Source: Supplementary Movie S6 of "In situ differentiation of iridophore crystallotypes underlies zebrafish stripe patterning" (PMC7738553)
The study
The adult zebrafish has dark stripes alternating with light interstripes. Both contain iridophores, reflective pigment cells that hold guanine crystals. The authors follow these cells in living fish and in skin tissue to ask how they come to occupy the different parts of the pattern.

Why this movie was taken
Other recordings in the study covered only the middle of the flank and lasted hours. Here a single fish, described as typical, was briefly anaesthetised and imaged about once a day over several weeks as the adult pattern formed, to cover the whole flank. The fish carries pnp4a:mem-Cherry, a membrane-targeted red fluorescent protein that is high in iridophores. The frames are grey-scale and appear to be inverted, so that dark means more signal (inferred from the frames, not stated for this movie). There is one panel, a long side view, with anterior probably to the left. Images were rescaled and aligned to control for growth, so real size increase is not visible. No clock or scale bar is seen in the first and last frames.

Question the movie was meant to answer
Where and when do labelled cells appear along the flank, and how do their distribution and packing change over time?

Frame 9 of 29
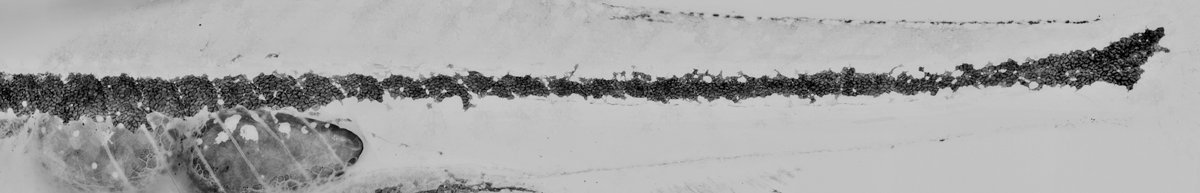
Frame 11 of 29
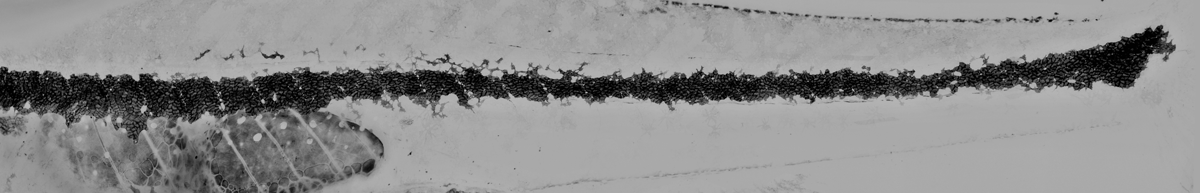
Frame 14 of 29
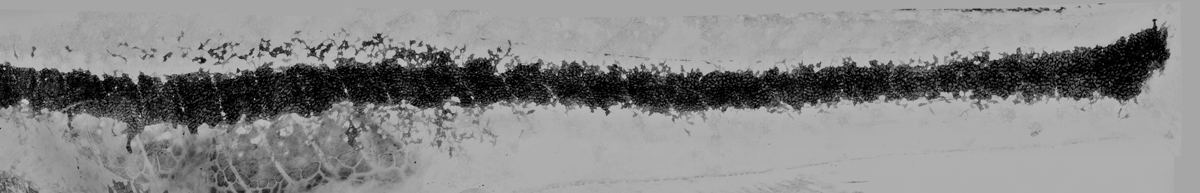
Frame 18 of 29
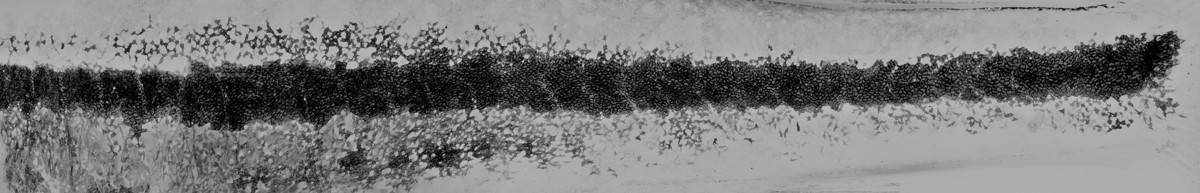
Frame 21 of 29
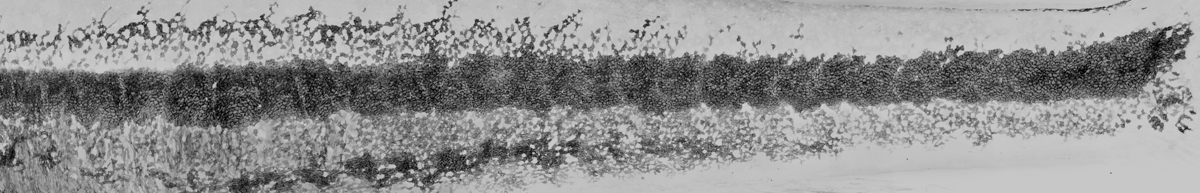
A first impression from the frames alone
A tongue of packed interstripe iridophores thins, and a strongly labelled cell then lies free in the ventral stripe region. Seen: a tiled tongue projects ventrally (frames 11-13), becomes a narrow finger (14), and is followed by a compact dark cell joined to the tongue by a thin neck (15). Next a dark branched cell or pair lies clear of a shortened tongue (16), and in frame 17 several paler angular cells occupy the same skin. Inference: one or a few edge cells left the dense sheet and became branched. The notes favour local differentiation and say only that migration cannot be excluded; this is a specific candidate for edge loosening. It may be a rare, local event beside general local differentiation. Continuity across daily frames is probable, not proven.

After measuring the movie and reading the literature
Tip of a pigment-cell tongue pinches off, fades
In one zebrafish, one small tongue of tightly packed reflective cells that had poked into the future dark stripe narrowed and left a single brightly labelled body on a thread beyond its end, which within two days looked wiry, dimmed and could no longer be told apart.

This is one event, in one of two fish imaged daily, and in one of three tongues followed over the gas bladder. The tests that would settle its meaning, lineage marking, sub-daily imaging, a death marker, depth and bright-field, cannot be run on these files.

What is seen: as the first light stripe widened, packed reflective cells sent a tongue downwards next to an oblique pale rod. It lengthened for several days and narrowed to a finger of about two or three cells. The next day its end lay 12 pixels higher, and beyond it, on a thin thread, sat one compact body labelled about as strongly as the sheet. A day later two thin, paler pieces lay slightly further down; after another day nothing distinct remained. Image displacement was too small to produce this.

What is inferred: that the body was the tongue's tip. Place, label and thread make this likely, not certain. Its fate is open. Object-based label fell 70, 41, 29, 24 and then none above threshold, which would suit death or fading, but a fixed-box sum did not fall smoothly and overlapped its control. Pale angular cells in frame 17 are not evidence of progeny, since they appear throughout the neighbouring skin. The pale round body beside the finger may be a melanophore, but its identity and any role are untested.

Other cases count against a general rule. Of the other two tongues, one blunted and was overtaken by the sheet, and one shortened among pale cells; neither was seen to shed a cell. In the second fish a hook of dense cells separates but stays dense, and a free dense cluster forms from pale cells and then joins the sheet, the opposite direction. That last case shows a free dense body can arise in place, which is why an independent origin is kept at about 12%.

The paper draws an edge cell loosening into the stripe as the model it rejects, and cites this movie as showing no sign of it. Its still figure of this fish jumps from day 12 to day 15, and its photoconversion was on the mid-flank. The nearest paper opened, Fadeev 2015, already says that wild-type dense cells sometimes overreach and are corrected, and that edge cells delaminate. What is left as new is a single day-by-day example of such a correction. It does not challenge the in-place model. Photoconverting such a tip, with half-hourly imaging and a death marker, would decide between survival, loss and independent origin.

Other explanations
These are whole-event probabilities.
1. Dense-to-loose conversion and survival (first reader): about 20%. For: branched shape in frame 16. Against: pale angular cells appear across the neighbouring skin in frame 17, with or without a tongue; no bright cell can be followed; mid-flank photoconversion found no marked interstripe cells in the stripe.
2. Death and fragmentation: about 36%. For: rounded, dark bead, then thin paler pieces, then nothing. Against: no death marker; branching also fits a living cell.
3. Tip reabsorbed or fate unresolvable: about 24%. For: the tongue itself retracted.
4. Independent new cell: about 12%. For: S7 frames 10-17, pale free cells darken into a dense cluster and join the sheet. Against: that took at least two days from a visible pale stage; here the bead was at sheet strength one day after the finger lay there.
5. Optical shadow or different depth: about 6%. The pale body lies by the neck, but the tongue shortens by 12 px and the bead changes shape.
6. Registration, stitching or display artefact: about 2%; displacement too small.

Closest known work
Nearest: PMC4446668 (Fadeev 2015; opened, passages): wild-type edge iridophores are said to delaminate to the loose form; dense iridophores occasionally spread too far and this is usually corrected; in mutants some seem to disappear. Same kind of event; differs in that no daily sequence of one tongue was seen in the passages read (its figures were not viewed).
PMC7738553 (source; opened): a dense group over the swim bladder separates but stays dense and joins an interstripe; dense cells recede near melanophores.
PMC4853480 (Walderich 2016; opened, passages): at ablation gaps, margin iridophores are loose and migrate, those behind become dense; regeneration, not a tongue losing its tip.
PMC6089994: model with iridophore form transitions; abstract only.
Left as new: one daily sequence, in one fish, of a dense tongue over the gas bladder losing its tip.

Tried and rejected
Fixed-box label sum: not monotonic and overlapping its control box; reported, not used as support. The 0.5 threshold fails in frame 10, splitting the paler sheet. A curved strand around a pale body at about (115,130), frames 13-16, looked like a second case, but its label stayed at 20-27; not counted. Automatic tongue count: the list changes from frame to frame and merges stripe cells with the sheet, so it could not give a reliable total; only three tongues in S6 were followed by eye. S7 scan hits inspected: a dark group at x 150-159 in frames 8-9, already free by frame 8 and gone by frame 10, may be a loss event but was not seen to leave the edge and its depth is unknown; x 191 is bladder texture; x 458 is the pale-to-dense cluster that joins the sheet; frame 16 hits lie among stripe cells or at the sheet edge.

